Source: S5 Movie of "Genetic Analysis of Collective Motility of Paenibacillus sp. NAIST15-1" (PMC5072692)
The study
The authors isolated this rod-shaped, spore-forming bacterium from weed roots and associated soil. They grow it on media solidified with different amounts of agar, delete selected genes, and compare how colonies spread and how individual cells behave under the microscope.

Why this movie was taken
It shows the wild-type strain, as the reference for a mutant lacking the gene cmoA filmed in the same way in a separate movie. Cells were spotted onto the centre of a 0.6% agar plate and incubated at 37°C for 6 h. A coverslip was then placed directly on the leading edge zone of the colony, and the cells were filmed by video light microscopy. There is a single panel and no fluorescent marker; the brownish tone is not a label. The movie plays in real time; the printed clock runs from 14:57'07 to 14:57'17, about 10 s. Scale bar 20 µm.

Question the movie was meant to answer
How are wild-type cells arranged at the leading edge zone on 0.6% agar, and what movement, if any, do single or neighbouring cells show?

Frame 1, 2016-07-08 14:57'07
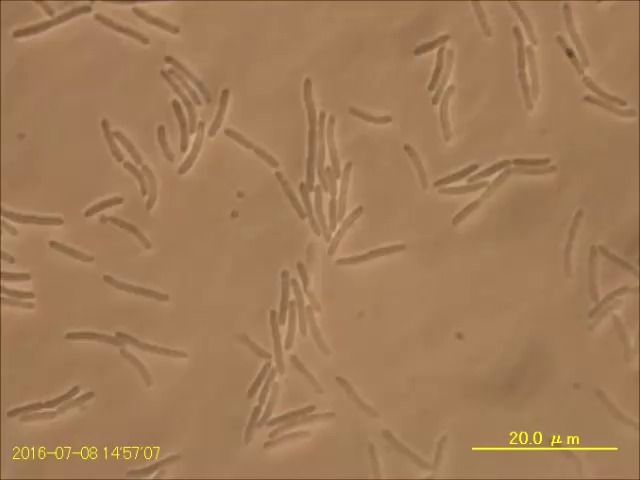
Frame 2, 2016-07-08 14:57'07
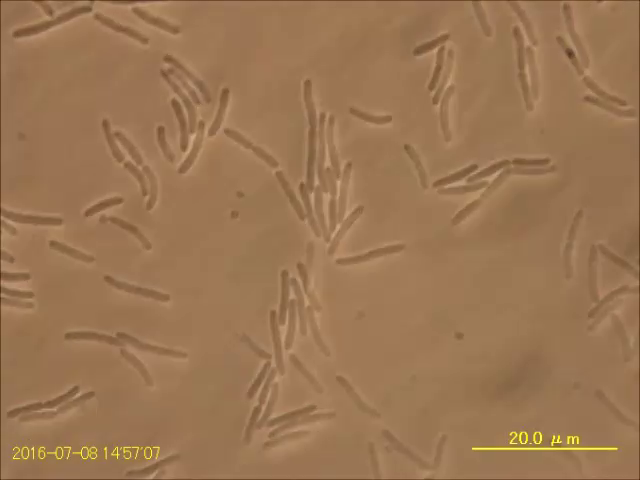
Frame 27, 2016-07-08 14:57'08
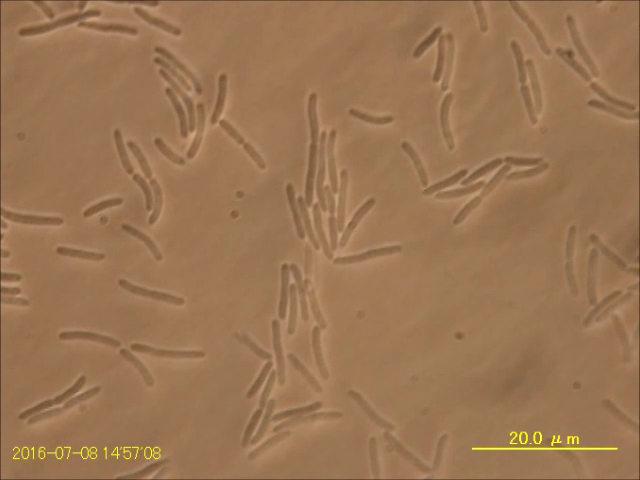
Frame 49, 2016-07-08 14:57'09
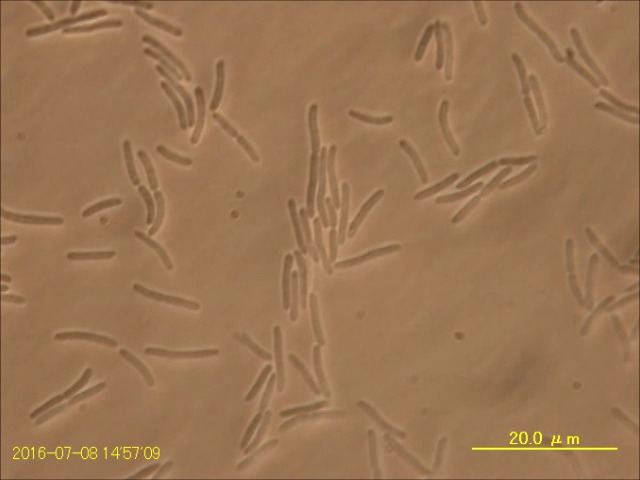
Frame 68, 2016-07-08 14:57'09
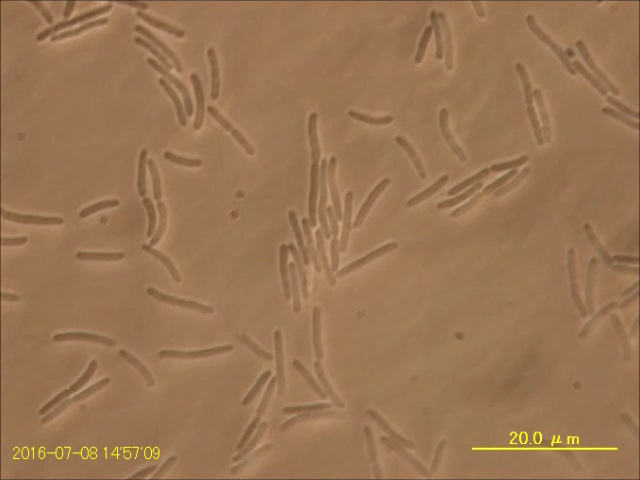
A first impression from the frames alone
A rod stalls against neighbours, then backs out along its own axis without turning round. Seen: by eye, the rod moves about 2-3 µm down its long axis (frames 1-61) and stalls with its lower end near two slanted rods (about frames 61-95). Both of its ends then move back up, about 6-8 µm by the last frame, while it also tilts. The notes followed only the tilt caused by the long rod and missed the axial reversal. Upward movement seems to begin at about frames 95-112, before or as the long rod's tip makes firm contact, so that push may not be the trigger. Established: some flagellated swarmers back out of jams by moving the flagellar bundle to the other pole. Inference: a blocked cell may reverse here too, which would help loose groups dissolve without jamming.

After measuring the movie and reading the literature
One bacterium backs up without turning round
One rod-shaped soil bacterium in a loose group slid slowly forward, slowed to a stop among its neighbours, and then slid back along its own length without turning round, starting about a second and a half before another cell bumped into it; why it did so cannot be told from the movie.

At the thin edge of a wild-type colony on soft agar, most cells in this 10 s movie slide steadily one way. One of an estimated 30-35 tracked cells does not. An upright rod below the large bundle slides about 3 µm down its own length, slows to a halt at frames 79-80, and slides back. It does not turn round: both poles change direction within a frame of each other, length is constant, and over the next 1.5 s the axis stays at 83-86°. The observation is real, with two corrections: the halt lasts about 0.5 s after a slow-down of about 2 s, and backing starts at about frames 80-85.

The long rod from the left did not start this. It was 4 µm away at the turn and touched only at about frames 126-127, when the cell had already backed about 1.2 µm. During contact the cell speeds up to about 2 µm/s and tilts by some 33°. Backing goes on after contact ends near frame 221, to 6-8 µm in all.

The cause is untested. Blocking is plausible: the gap ahead of the leading tip was smallest, about 0.9 µm, just as the cell stopped, and neighbours lay along its flank. But no body touched the tip, and flagella cannot be seen. Jam-triggered and spontaneous reversal both fit.

Passive transport is the main rival, and some measurements favour it. The nearest right-hand rod, under 1 µm away, reversed from down to up within about half a second of the target, and the stuck rod touching the target drifted slightly down and up in step. Against it, that right-hand rod soon went down again while the target kept backing, and other tracked rods, one about 0.5 µm away, moved down throughout the turn. I give self-driven reversal about 60%, passive transport about 30%.

The next-largest back-and-forth in this movie was about 1 µm. Other movies gave no usable case: in the packed cmoA mutant field the apparent hits were tracking errors.

The paper does not mention the event. It says wild-type clusters advance without stalling and reserves turning back for the cmoA mutant; Fig 8E and S11 Fig are stills. Backing out of a jam is well known in E. coli swarms, with a similar half-second pause, and slow shunting is described in Paenibacillus vortex. This is a single example of known behaviour; the idea that it keeps loose groups from jamming is untested.

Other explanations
1. Push by the long rod: rejected as trigger (contact 1.55 s late, about 1.2 µm already backed), supported as contributor to later speed and tilt. As the starting cause under 5%.
2. Passive transport by neighbours or their flagella-driven fluid, or drag downwards against a steady upward drive: about 30%. For: low speeds, start beside the bundle, smooth slow-down, and the in-step reversal of the nearest right-hand rod and the slight in-step drift of the stuck rod. Against: other rods, one of them about 0.5 µm away, keep going down; the in-step match lasts about 1 s while the target backs for over 7 s. No tracer.
3. Spontaneous unblocked reversal: fits the smooth slow-down and lack of tip contact. It is inside the 60%, about equal with a jam-triggered one; this movie cannot separate them.
4. Tracking error, two cells confused, stage movement: under 2%.
5. Recoil of tangled flagella: about 3%; would have to explain over 8 µm of sustained backing.

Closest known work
Nearest: PMC7326100 (opened): E. coli swarmers jam, stop and back up with head-tail exchange, on average every 2.5 s and taking about 0.5 s, even without motor switching, as the bundle moves to the other pole. Same: axial back-out, dwell of about 0.5 s. Different: species, direct jam, flagella seen, repeated events. Left as new: only that one cell of this Paenibacillus strain does something similar.
PMC2268691 (opened): Paenibacillus vortex; a mitomycin-elongated cell shunts slowly back and forth (<5 µm/min), and single cells show limited shunting or rotation. Same genus and two-way movement; far slower, drug-elongated, hard agar.
PMC11623706 (opened): B. subtilis swarmers at low density stall; reversals mentioned but not studied.
PMC5072692 (source, opened): cmoA mutant cells "turned back".
From memory, not found by search: periodic reversals in P. dendritiformis swarms; B. subtilis reversal at an obstacle. If recalled correctly these are closer and leave still less as new.

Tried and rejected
A free-length tracker jumped onto the long rod after about frame 175; replaced by the fixed-length fit. First population run printed nothing, two more crashed on a frame index; completed in a check, where one seed failed. The slanted-rod track is unreliable before about frame 100 (correlation about 0.5) and is not used. Apparent reversals in S6 were false detections. Stage drift, splices and long-rod push as trigger were rejected. Bulk flow over the whole field is contradicted, but local flow is not excluded.

